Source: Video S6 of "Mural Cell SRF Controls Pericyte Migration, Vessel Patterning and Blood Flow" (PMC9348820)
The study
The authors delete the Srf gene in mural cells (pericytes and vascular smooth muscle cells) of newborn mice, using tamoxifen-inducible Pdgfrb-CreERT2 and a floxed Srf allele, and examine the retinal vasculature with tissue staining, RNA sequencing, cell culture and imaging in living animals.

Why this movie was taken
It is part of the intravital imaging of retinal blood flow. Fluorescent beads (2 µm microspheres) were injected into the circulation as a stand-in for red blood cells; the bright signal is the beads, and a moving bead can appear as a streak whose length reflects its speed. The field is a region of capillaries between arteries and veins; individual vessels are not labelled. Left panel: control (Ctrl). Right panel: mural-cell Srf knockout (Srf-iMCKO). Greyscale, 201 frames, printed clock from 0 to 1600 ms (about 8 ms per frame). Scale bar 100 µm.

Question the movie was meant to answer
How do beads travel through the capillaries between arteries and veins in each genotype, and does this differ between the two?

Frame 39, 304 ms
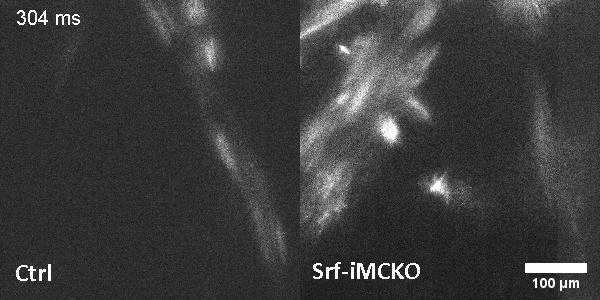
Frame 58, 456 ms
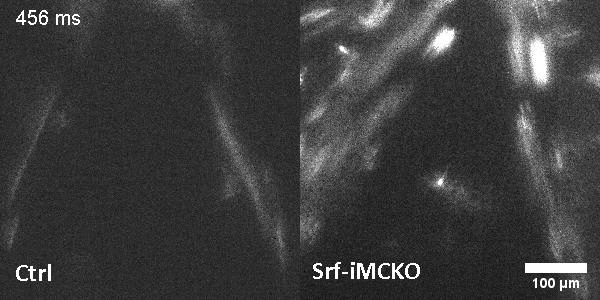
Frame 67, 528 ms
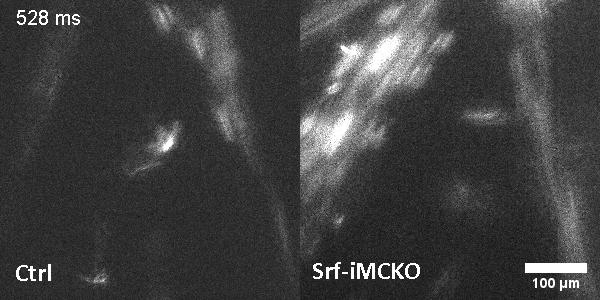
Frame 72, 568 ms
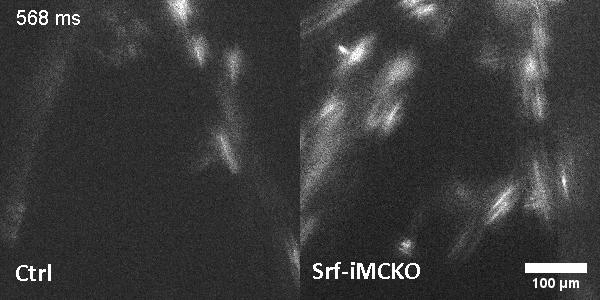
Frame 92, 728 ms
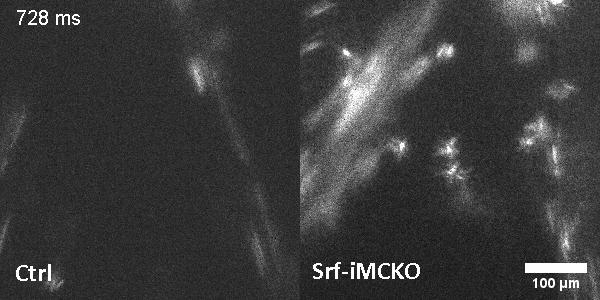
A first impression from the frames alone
One capillary route is used repeatedly in the knockout, and bead shape in it changes with the arterial phase. Pulse-gated stalling was inferred from beads in different places, where local geometry could explain the pauses. Seen in frames: signals recur along one nearly horizontal line at about 224, 528-544, 640-680, 776, 1136, 1184, 1232, 1280, 1472 and 1552 ms. They are drawn out at 528, 680, 776, 1136 and 1280 ms, at or just after surges. They are compact and star-like at 1184, 1232, 1472 and 1552 ms, when arterial beads are in patches. Inference: if this is one vessel, it acts as its own control, and its velocity alternates with the beat. It also suggests that a few preferred channels carry much of the remaining crossing flow. Established knowledge: healthy retinal capillaries also pulse, so the amount of modulation is what could be new.

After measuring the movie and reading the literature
One mutant capillary route pulses with the artery
In one mutant retina, beads repeatedly use a narrow channel whose speed follows the artery's beat, but most of them appear beyond the artery, so the channel seems to pass across it instead of linking artery to vein.

What cannot be decided here comes first: one control and one mutant eye cannot show whether Srf loss causes the pulsation, and without a vessel dye the channel's depth and source stay unknown.

Mural cells give arteries their tone. In this mutant the authors show strongly pulsing arteries and fewer beads crossing capillaries. The first reader proposed that one capillary is used repeatedly and that bead speed in it follows the arterial beat.

The route is real: I listed 23 passages along one line, and tracked beads move from the left vessel to the right. The right-hand artery beats every 13-17 frames. Speed could be measured for 9 of 23 beads. Their mean step per frame rises from about 28 pixels when the artery is slow to about 80 or more when it is fast (rho 0.77, p=0.009; 0.8% of off-beat shifts do as well). One bead, frames 185-188, slows from 46 to 27 to 13 pixels as the artery slows. Slow and fast beads share a segment, so geometry is not enough. Against this, streak length, the reader's cue, is weak (p=0.09; 17% of shifts match), a first shift test gave 6%, and 3 of 12 single-frame beads fall outside the fast phase.

Two corrections follow. The star-like beads at 1184 and 1552 ms belong to another vessel that crosses this line; at 1552 ms the channel bead itself was fast. And the channel seems not to join the artery: 17 of 23 passages are followed one frame later by signal beyond it at the same height, against at most 8 in shifted data (correlation 0.64; frames). Six of 23 were not, and 9 of 30 far-side events have another source, so some beads may behave differently. Tracked beads also run from vein side to artery side. A vessel passing over or under the artery is the simplest reading. Counting such beads as artery-to-vein crossings would mislead; whether the authors did is unknown. That the channel carries much of the remaining crossing flow is unsupported.

Healthy mouse retinal capillaries pulse too (PMC6516827), and a control path varies 2.4-fold, so an abnormal amount is not shown. Fig 8C and S8E treat only arteries and veins.

Caution on units: streaks are shorter than steps and the clock implies 494 beats per minute, about twice the published anaesthetised rate; it may show exposure instead of frame interval (inference).

Verdict: beat-following flow in one vessel of one mutant eye, a new case of known behaviour.

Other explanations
1. Several vessels at different depths mimic one channel. Partly true (vertical route, third vessel) and explains two of the reader's star cases. For it: 9 of 30 far-side events without a channel bead. Against: slow and fast beads share centroids, 17 of 23 relay. As the full explanation 10%.
2. Ordinary capillary pulsatility with no mutant excess. For it: healthy mouse retinal capillaries pulse (PMC6516827, opened); a control path varies 2.4-fold. Against: per-bead steps here vary about 3-fold (27.6-87.9 px) and single steps 13-88, but the vessels are unmatched. Not excluded: 60%.
3. Channel is an arteriole or collateral, not a capillary. For it: 16-18 um/ms peaks on the printed clock against a KO capillary mean near 3 in Fig 8B. Against: peaks may halve if the clock is wrong. 35%.
4. Some beads join the artery: the 6 of 23 without relay allow it. For all beads 8%; for a minority 25%.
5. Display or motion artefact: camera with 8 ms exposure, no duplicate frames. Star shapes may be optical, so they are not a speed measure. Under 5%.
6. Chance phase match among 9 beads: 8%.

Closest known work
Nearest, opened: PMC6516827. Same: pulsatile flow in mouse retina, in all 33 arterioles and venules and routinely in capillaries. Differs: healthy mice, no mural-cell defect. What is left as new: only the same behaviour in one vessel of an Srf mural knockout, and that this vessel seems to pass the artery. 
Opened: PMC9348820 (source): pulsatile arteries in this mutant, no capillary phase analysis. 
Search result only, not opened: PMC4643246 (Notch1/3 pericyte dysfunction and arteriovenous malformations); PMC10196747 (impaired pulsatility damping in human brain arteries). 
Searches gave no paper on capillary pulsatility after loss of mural contractility; they cover titles and abstracts of open papers only.

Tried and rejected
Seed maps for the feeding vessel: nothing clear beyond the vein. Control heart rate: no dependable peak (S5 control peaks near 13 Hz weak). Streak length as proof of phase locking: too weak. First shift test: 6%, replaced by a per-bead test with whole-beat shifts set apart. Artery crossing in S5: at most 0.15. Share of all crossings carried by the channel: not measured.
By-product: streaks are shorter than steps (slope 0.29, r=0.52; fast beads FWHM mostly 28-38 px against steps near 80, but merged beads gave 66-68), and 8.2 Hz on the clock is 494 bpm, about twice the 186-302 bpm in anaesthetised mice. The printed 8 ms may be exposure, with a true interval near 16-20 ms (inference, 60%). Step speeds in um/ms would then about halve; phase results would not change.

